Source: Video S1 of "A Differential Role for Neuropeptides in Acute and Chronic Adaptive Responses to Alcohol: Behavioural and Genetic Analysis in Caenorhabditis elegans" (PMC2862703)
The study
The authors place adult worms on agar plates with a single distant spot of E. coli food (a 'food race') and compare how worms move when they have never met ethanol, are in ethanol, or have been kept on ethanol and then removed from it. They also test mutants.

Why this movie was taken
It is the reference recording, a wild-type (N2) worm never exposed to ethanol and filmed without ethanol. For filming, worms were kept on plates for 6 h, washed in M9 buffer, and placed singly on the food race plate, 2 cm from the edge opposite the food. Recording began after 5 min there. Single grey-scale view through a dissecting microscope with a Hamamatsu camera; no fluorescent marker, and the worm appears darker than the agar. The methods describe 30 s recordings; playback is 2x normal speed. The exact frame interval of this file is not given, and there is no scale bar or clock.

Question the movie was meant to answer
How does an untreated worm move on the plate, in body posture, direction of travel and turning?

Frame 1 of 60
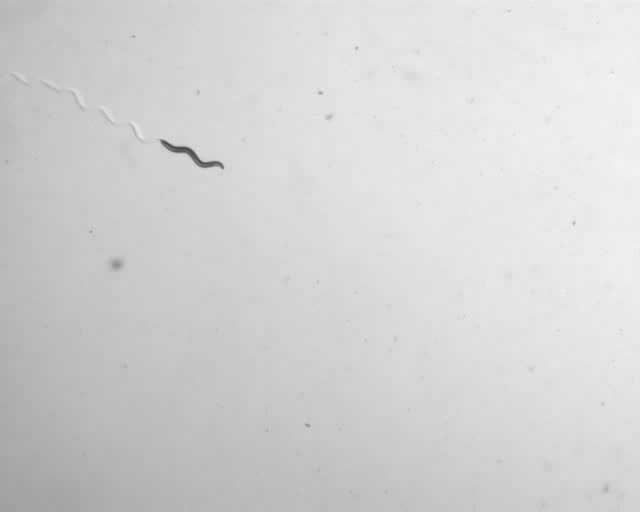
The animal is an adult C. elegans, lying on its side and crawling by passing dorsoventral bends along its body. Its body-wall muscles run in four longitudinal strips. From other work, cholinergic motor neurons (B-type for forward, A-type for backward travel) contract one side while GABAergic D-type neurons relax the other. Stretch feedback passes each bend toward the tail, and command interneurons such as AVB and AVA select direction. Bends push against the groove the worm presses into the agar, giving thrust. Chemosensory neurons bias reversals and turns, so an animal seeking distant food can navigate. This untreated worm sets the baseline for posture, direction and turning against which ethanol and withdrawal can be judged.

The worm holds roughly two shallow, smooth waves along its length, so dorsal and ventral muscles are contracting in alternation without deep coiling. Its wavy track joins the end farther from open agar, so that end is probably the tail and the worm has been moving forward. The track's regular undulations along a nearly straight heading suggest a sustained run with no obvious reversal or sharp turn. Speed, and whether it is heading for food, cannot be judged from one frame.

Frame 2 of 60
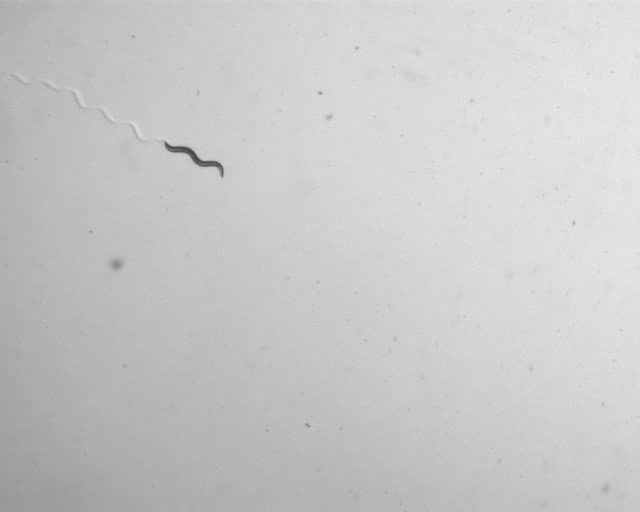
The worm is crawling forward by starting a new bend at its head while the rest of the body follows the path already set. The tail tip has advanced by somewhat under a tenth of a body length, leaving fresh track behind it. This supports the earlier head and tail assignment. The mid-body crests stay almost fixed on the agar as the animal slides through them, so the bends are travelling tailward along the body at about the speed the worm advances, with little slip.

The leading end has changed most: it has extended and curled more strongly to one side. Head and neck muscles on the inside of that curve are probably contracting, driven by head motor neurons such as SMD and RMD, with B-type neurons then expected to pass the bend backward. Whether this side is dorsal or ventral cannot be told. This could be an ordinary head swing or the start of a steered turn; the next bends will show which.

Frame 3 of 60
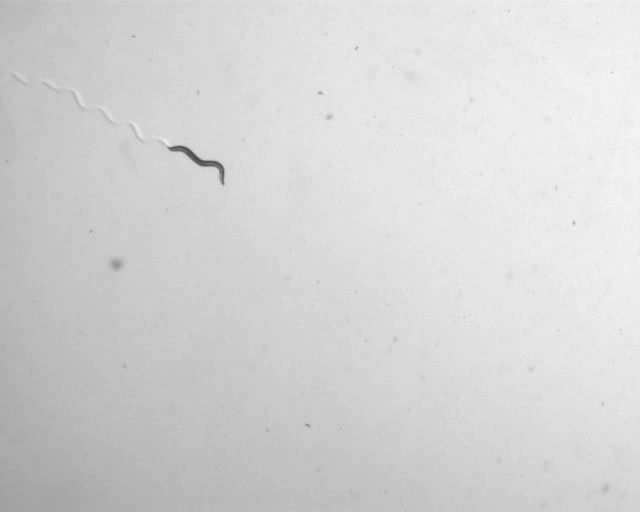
The worm is still running forward, and the bend begun at its head is now passing into the neck. The crook of that bend has stayed almost in place on the agar while the nose has pushed about a tenth of a body length past it, so the curve now sits farther back along the body. This is what is expected if B-type motor neurons relay the bend from segment to segment, with stretch feedback probably coupling each region to the one ahead. At the other end, the tail has slid out of its last small curve and left fresh groove along the same path, so one bend is leaving the body as another enters.

The nose tip now angles slightly back the other way, probably the first contraction of the opposing head muscles. That favours an ordinary head swing over a committed sharp turn. Yet this bend leaves the anterior body steeper to the old heading than most of the track's waves, so a gradual steer remains possible.

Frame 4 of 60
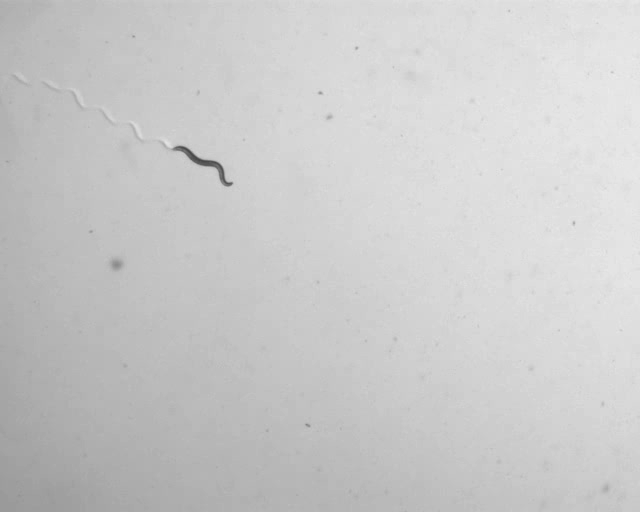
The worm has reversed its head bend while still crawling forward, so the opposing head and neck muscles have now taken over. The slight counter-angle of the nose seen earlier has become a tight hook toward the opposite side. Dorsal and ventral head motor circuits probably hand over here: SMD and RMD neurons drive opposite sides in turn. From other work, GABAergic RME neurons help limit how far each swing goes.

The previous bend has not been undone. Its crook stays nearly fixed on the agar and now lies in the anterior body, with the new, opposite bend ahead of it, while the tail has slid forward by somewhat under a tenth of a body length. Two successive bends of opposite sign are thus travelling tailward together, with thrust still well coupled to the groove.

The hook carries the nose back across the old heading, favouring a normal head swing and weakening the steered-turn reading. The net heading still needs a full cycle to judge.

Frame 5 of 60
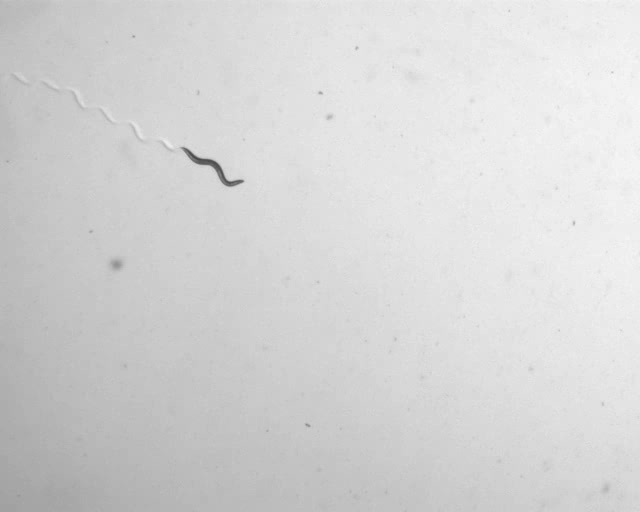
The worm is still running forward, and the tight hook at its head has become a broader bend in the neck. The nose has pushed forward by somewhat over a tenth of a body length while the trough of the hook stayed almost fixed on the agar. Contraction on the inside of this curve is therefore probably passing from head to neck muscles, with the B-type motor neurons behind relaying it. The head ahead of the bend is fairly straight, so the next opposite contraction is not yet evident. At the rear, the tail has slid through its last crest, completing the exchange of one bend entering as another leaves.

The last two bends carry the anterior body to opposite sides of the old heading at similar angles, and the nose has come back toward the line of the track. A sharp turn is therefore less likely. However, the line joining successive bends on this side already lies about ten degrees off the older track, so the swings may not balance exactly and a gentle steer stays open.

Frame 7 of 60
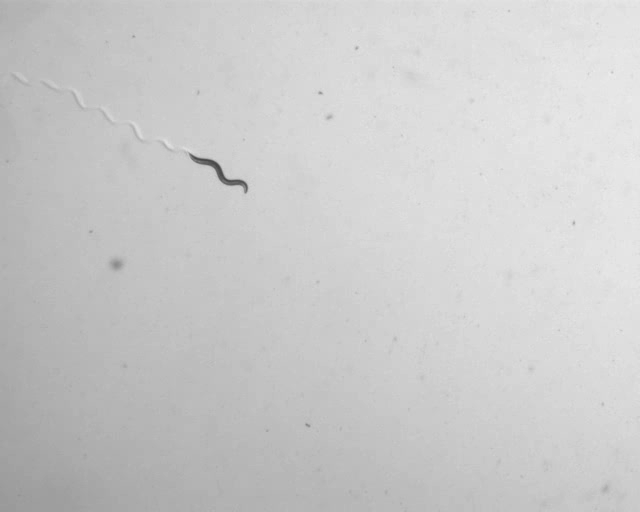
The worm has completed a full head-bending cycle without leaving its forward run: the head has switched sides again and now hooks toward the side it favoured at the start of the sequence. The opposing contraction missing at frame 5 began as a slight dip of the nose at frame 6 and became a tight hook by frame 7. Head motor circuits have thus handed activity from one side to the other and back in about five frames, probably through SMD and RMD alternation with feedback from the bending head.

The previous bend has not straightened. Its trough stays almost fixed on the agar and now lies farther back, in the anterior body, while the tail has slid forward by about a tenth of a body length along the groove. Bends are still being started at the head and passed tailward, probably by B-type motor neurons.

The nose points steeply across the heading, but so did earlier head swings that were then answered by a counter-bend. The body axis is tilted by nearly ten degrees from the older track, toward the side of the present hook, so a gentle steer within the run is likelier than a sharp turn.

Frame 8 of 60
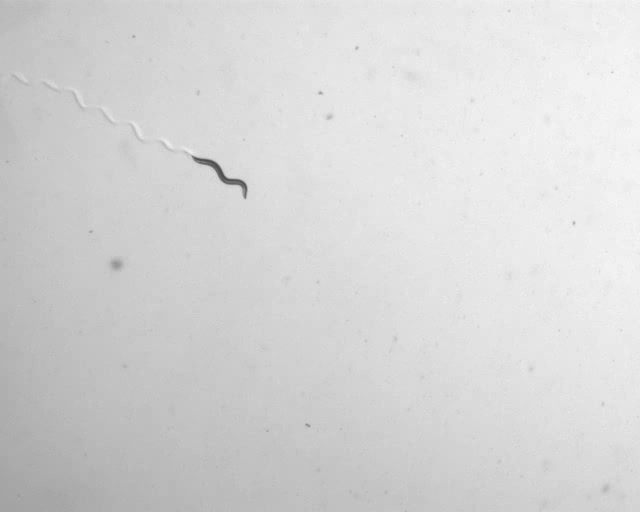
The worm is still running forward, and its newest head bend is becoming a neck bend, repeating the step seen when the first one passed backward. The crook of the hook has stayed almost fixed on the agar while the nose has extended by somewhat under a tenth of a body length beyond it. The tail has moved forward along the groove by a similar amount, so the animal is advancing as a whole rather than just stretching its head. Neck muscles on the inside of the curve are probably now taking over the contraction.

The head beyond the crook is fairly straight and points steeply across the track's heading, with no clear counter-bend yet, so the opposing head muscles have probably not taken over. A steered turn therefore stays possible, though the same posture earlier was followed by a balancing swing. The trunk lies roughly ten degrees off the original line, as at frame 7, so the slight tilt has persisted. There is no reversal.

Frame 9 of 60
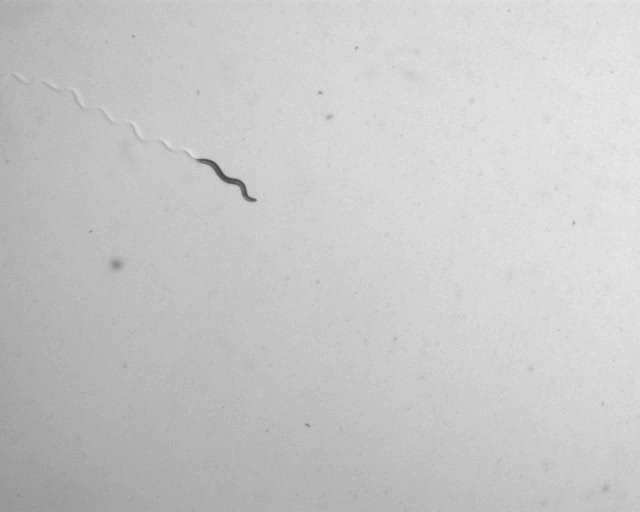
The worm has switched its head bend again while still running forward, so the opposing head and neck muscles missing at frame 8 have now taken over. The nose has gone from pointing steeply across the heading to a hook toward the other side, the same posture as at frame 4. One full head cycle thus again takes about five frames, suggesting a steady rhythm, probably from alternating SMD and RMD activity with feedback from the bent head.

The crook of the previous bend stays nearly fixed on the agar and now lies behind the new one, while the tail has slid forward by nearly a tenth of a body length. Thrust is still well coupled to the groove.

This counter-swing argues against a sharp turn. The body axis is still tilted roughly ten degrees from the older track. A gentle steer, probably from slightly unequal head swings, remains possible; the next cycle should test it.

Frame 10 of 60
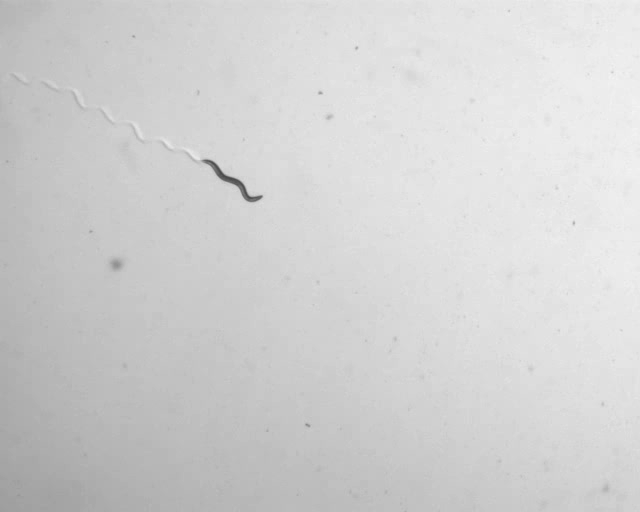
The worm is still running forward, and its head is bending farther toward the side it had just adopted. The nose has advanced by a little under a tenth of a body length and now angles clearly back across the heading. The crook of the hook has barely moved on the agar and now lies nearer the neck. The contraction is therefore being passed backward while head muscles on the inside of the curve probably stay active, with no opposing contraction visible yet.

The tail has advanced by a similar amount, into its last crest, and the mid-body bends remain almost fixed on the agar, so thrust still comes with little slip.

This counter-swing carries the head at least as far from the heading as the preceding opposite bend did, which could offset the slight tilt of the body axis noted at frame 9. End-to-end direction varies with head phase, so a gentle steer is weakened but not excluded.

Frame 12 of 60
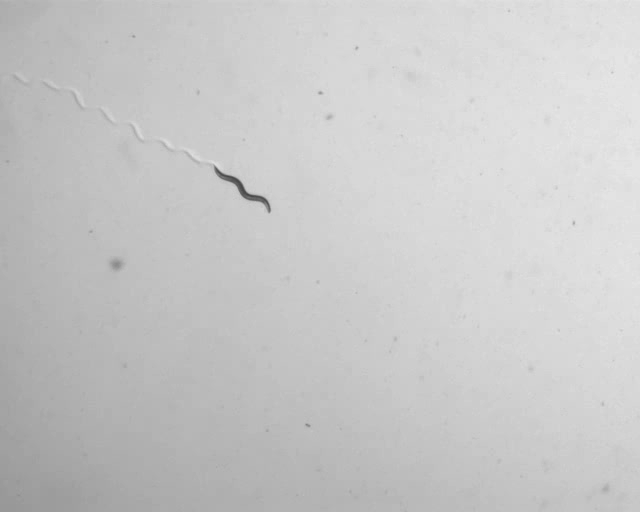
The worm has switched sides again without breaking its forward run: the opposing head muscles missing at frame 10 came on first as a small dip of the nose at frame 11, then deepened into a hook drawing in the neck by frame 12. The new bend sits as far behind the nose as the same-side bend at frame 8, so this head cycle took about four frames, a little shorter than the five or so before. The alternation itself is regular, which fits head motor circuits probably including SMD and RMD.

The previous bend's crook has stayed nearly fixed on the agar and now lies in the anterior body, while the tail has slid past its last crest, advancing by about 0.2 of a body length. Thrust still comes with little slip.

Successive same-side bends now line up roughly ten degrees off the older track, toward the side of the present hook. This revives the gentle steer that frame 10 seemed to weaken, probably from slightly unequal head swings. Nothing resembles a sharp turn, and its relation to food is unknown.

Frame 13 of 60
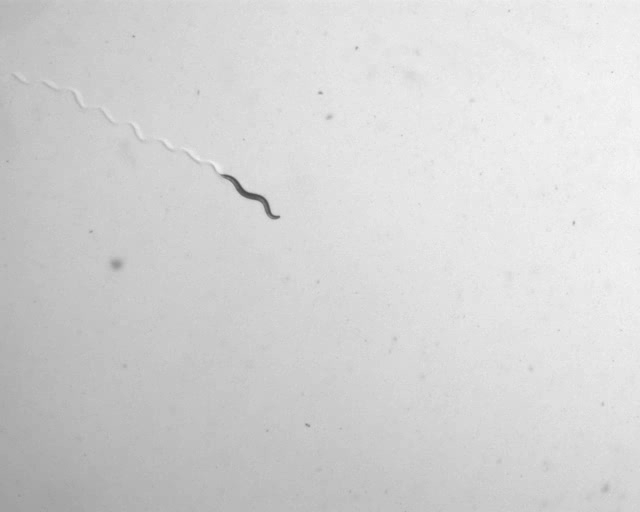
The worm has switched its head bend yet again while running forward: the head and neck muscles on the other side, quiet at frame 12, produced an opposing hook within one interval. The same single-interval handover followed the matching posture at frame 8, so this head cycle, from frame 9 to frame 13, took about four frames.

The tail has also moved about 0.14 of a body length along its groove, more than in most single intervals before. Crawling and head bending may therefore have sped up together since the opening cycles of about five frames, as expected if the body wave sets forward speed, though frame spacing may be uneven. Earlier bends remain almost fixed on the agar, so slip stays low.

The new bend lines up with the previous one on its side roughly 10–15 degrees off the older track, matching the tilt from the opposite-side bends at frame 12. Both sides now support a gentle steer within a run, probably through a small bias in head swings, with no sharp turn or reversal.

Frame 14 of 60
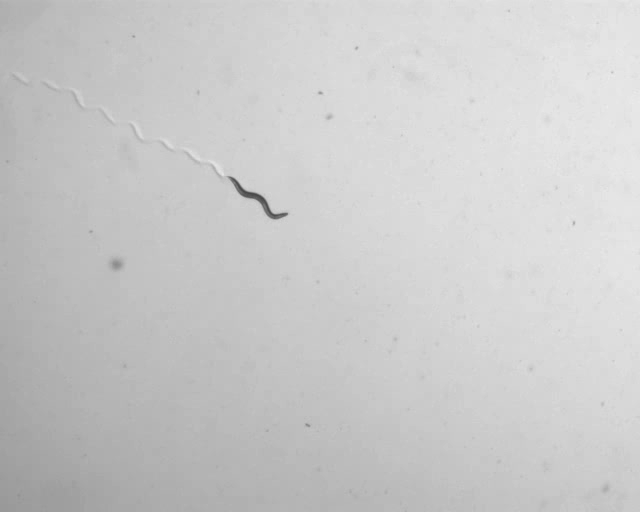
The worm is still running forward, and contraction on the inside of its newest head bend is deepening and spreading into the neck. The crook has stayed almost fixed on the agar while the nose has pushed about a tenth of a body length beyond it and now angles well back across the heading. No opposing head contraction is visible yet.

The tail has advanced about 0.11 of a body length along its groove, less than in the last interval but more than the average of about 0.08 up to frame 9. This posture matches frame 10, four frames earlier, whereas the first cycles took about five. Longer steps and shorter cycles together fit a modest speed-up of the crawling rhythm, unless the frames are farther apart here.

This swing is directed against the gentle steer and could partly offset it. However, a similar swing at frame 10 did not remove the tilt, so a slight bias in head bending remains possible.

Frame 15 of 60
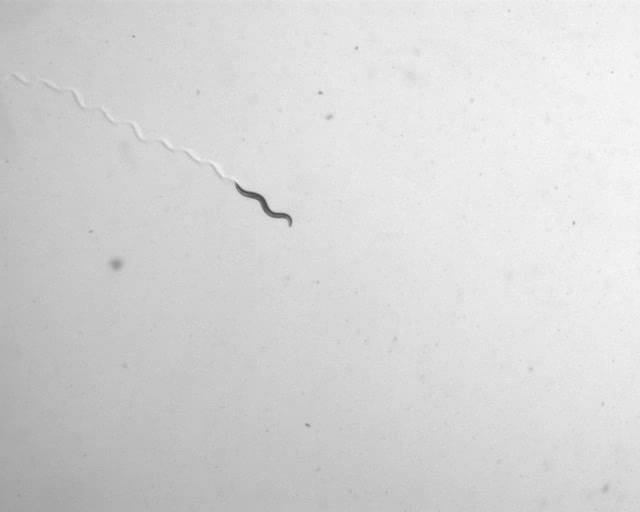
The worm has switched its head bend again without leaving its forward run: head muscles on the side quiet at frame 14 have contracted into a tight hook, turning the nose steeply across the heading. The preceding crook stays almost fixed on the agar and now lies behind this new bend, so the head has handed over while the neck bend persists, probably through SMD and RMD alternation ahead of B-type relay.

The tail has slid about 0.13 of a body length along its groove. The opposite swing has been and gone since the nose dip at frame 11, so this cycle again took about four frames. Four-frame cycles and longer steps are now holding together, which suggests a modest speed-up of the run, although wider frame spacing would link them too.

This bend lines up with the last one on its side about ten degrees off the older track. The counter-swing therefore did not cancel the gentle steer, which still looks like a small head-swing bias rather than a sharp turn.

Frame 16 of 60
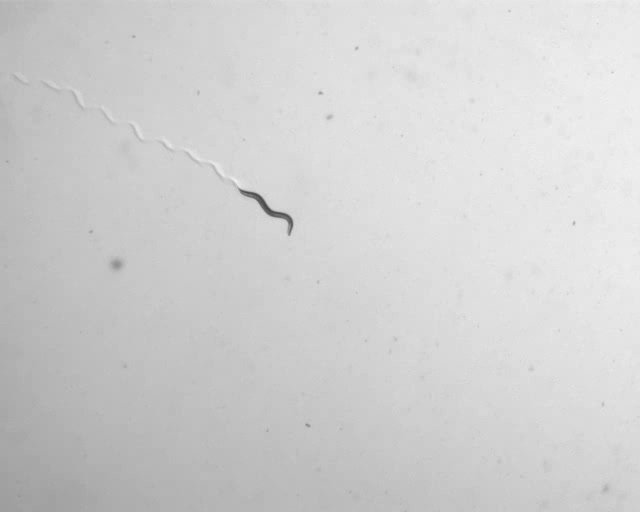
The worm is still running forward, and its newest head bend is becoming a neck bend: muscles on the inside of the curve stay contracted over a longer stretch as the nose pushes past. The nose has advanced about 0.11 of a body length while the crook has broadened but stayed almost fixed on the agar. B-type motor neurons are probably beginning to relay this bend backward. The head beyond it is fairly straight, so the opposing head muscles have not visibly taken over.

The tail has slid about 0.1 of a body length along its groove, less than in the last interval. Long and short steps have alternated since frame 13, which fits uneven frame spacing. Their average is still above that of the first frames, so a modest speed-up remains possible as well.

The head now points some 60–70 degrees off the body axis, toward the side of the gentle steer. That could deepen the steer, but similarly steep swings were followed by counter-bends, so a sharp turn is not yet indicated.

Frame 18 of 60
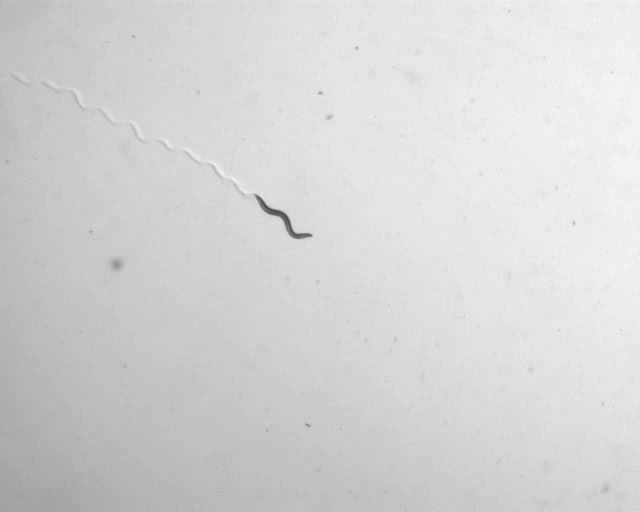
The worm has switched its head bend back to the other side while still running forward, and the new bend is already passing into the neck. The opposing head muscles not yet visible at frame 16 produced a tight hook by frame 17. By frame 18 the nose had pushed on beyond it while the crook broadened almost in place on the agar. Inner-side contraction is therefore probably spreading from head to neck. The steep head swing of frame 16 was met by a counter-bend, so it was not the start of a sharp turn.

This posture repeats those of frames 10 and 14, so the last two cycles took about four frames each, shorter than the first counts of five. The tail again made a longer step, then a shorter one, strengthening uneven frame spacing as the cause of the alternation.

The latest bend lines up with the previous one on its side roughly 15 degrees off the older track. The gentle steer therefore persists, probably through a small head-swing bias; its relation to food remains unknown.

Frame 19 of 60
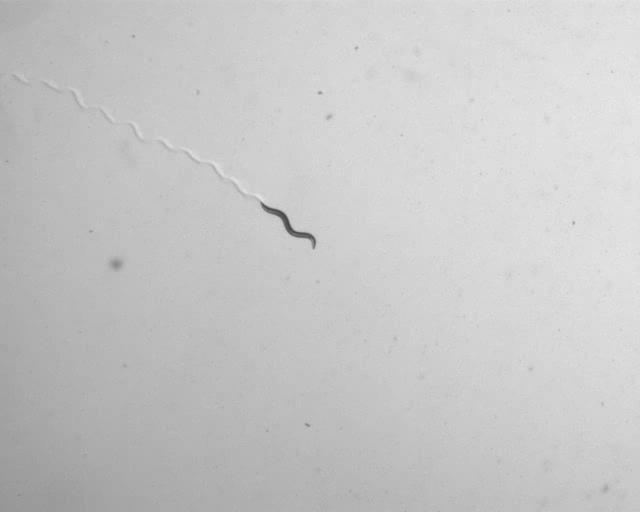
The worm has switched its head bend again within one interval while still running forward. The head muscles quiet at frame 18 have contracted into a tight hook, swinging the nose by roughly a right angle to point steeply across the heading. Behind it, the preceding bend has not relaxed: its crook stays almost fixed on the agar and now lies in the anterior body. The head circuit, probably SMD and RMD, has therefore started the next half-cycle while motor neurons behind still hold and relay the last one.

This posture repeats frame 15, making a third cycle of about four frames. The tail has slid about 0.13 of a body length, another long step paired with a quick handover. Long steps have fallen on every odd frame since 13, which a worm's own speed changes would be unlikely to match, so uneven frame spacing remains the better explanation.

The new bend lines up with the last on its side roughly 15 degrees off the older track, close to the estimate from the opposite side at frame 18, so the gentle steer is holding rather than tightening.

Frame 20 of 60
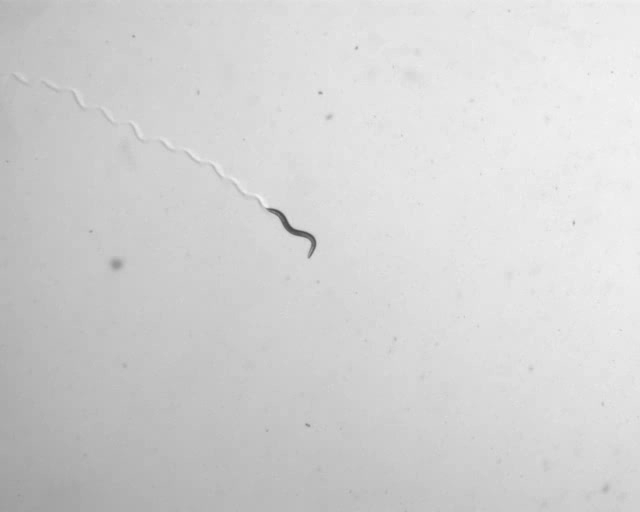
The worm is still running forward, but it is deepening its latest head bend instead of switching sides. Muscles on the inner side now hold a curve that reaches into the neck, while the nose has pushed about 0.12 of a body length beyond a crook that has moved little on the agar. B-type motor neurons are probably taking over the neck part of the bend, with head motor neurons still active on the same side. No opposing contraction is visible yet.

The nose now points roughly 70 degrees off the trunk's axis, somewhat steeper than at frame 16 in the same phase. It leans toward the side of the gentle steer, so this could be a stronger steering bend or just variation between swings. A weaker or late counter-bend would favour steering.

The tail has followed its groove by about 0.11 of a body length, so the worm has neither paused nor reversed. This step differs too little from the last to test the frame-spacing idea further.

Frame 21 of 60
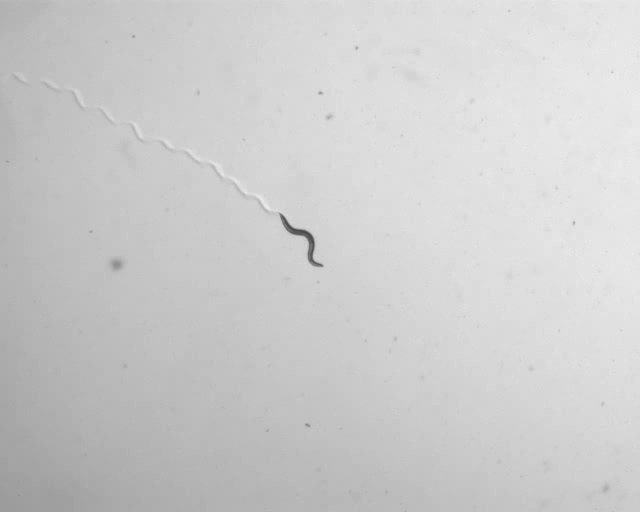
The worm has switched head muscles promptly while still running forward, but its path is now bending more. The nose has swung back by about a right angle into a tight hook, four frames after the matching hook at frame 17. The counter-bend is therefore neither late nor clearly weak, as a collapse into a sharp turn would have suggested. The deep bend before it has not relaxed: its crook stays almost fixed on the agar and now lies in the anterior body, probably held and relayed by B-type motor neurons.

This hook formed farther toward the steering side, placing successive same-side bends roughly 25–30 degrees off the older track. Frame 19's "holding rather than tightening" no longer fits. The steer probably comes from a deeper head bend on one side rather than a weaker reply on the other, and one wave may overstate it.

The tail slid about 0.17 of a body length along its groove, the longest step yet and again on an odd frame, so uneven frame spacing remains likely.

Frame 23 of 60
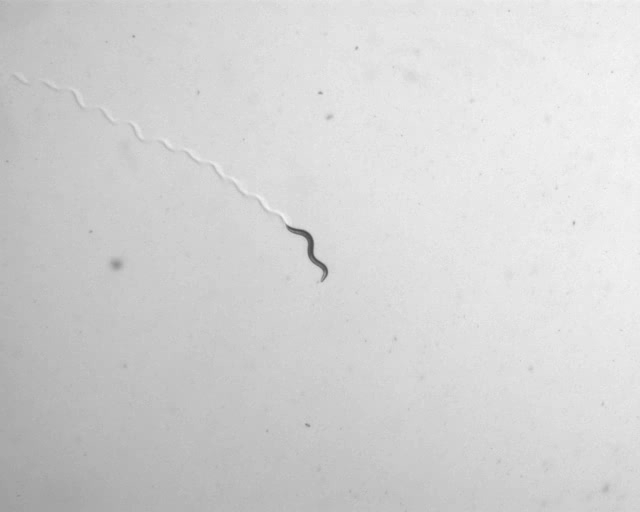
The worm has switched head muscles again while still running forward, and its gentle steer now shows on both sides of the wave. The earlier head bend first passed into the neck as the nose pushed beyond it, with a slight tilt at the tip. By frame 23, contraction on the opposite side had formed a tight hook, four frames after the matching hook at frame 19. That preceding bend has not relaxed: its trough stays almost fixed on the agar and now lies in the anterior body, probably maintained by B-type motor neurons.

The new bend lines up with the last one on its side roughly 40 degrees off the older track. This supports frame 21's tightening against its caution that one wave might overstate it. The course is thus probably curving through successive biased head swings, without a reversal or a deep omega bend. Whether it steers toward food is unknown.

The tail has followed its groove by nearly 0.2 of a body length over two intervals, the second step again longer, in keeping with uneven frame spacing.

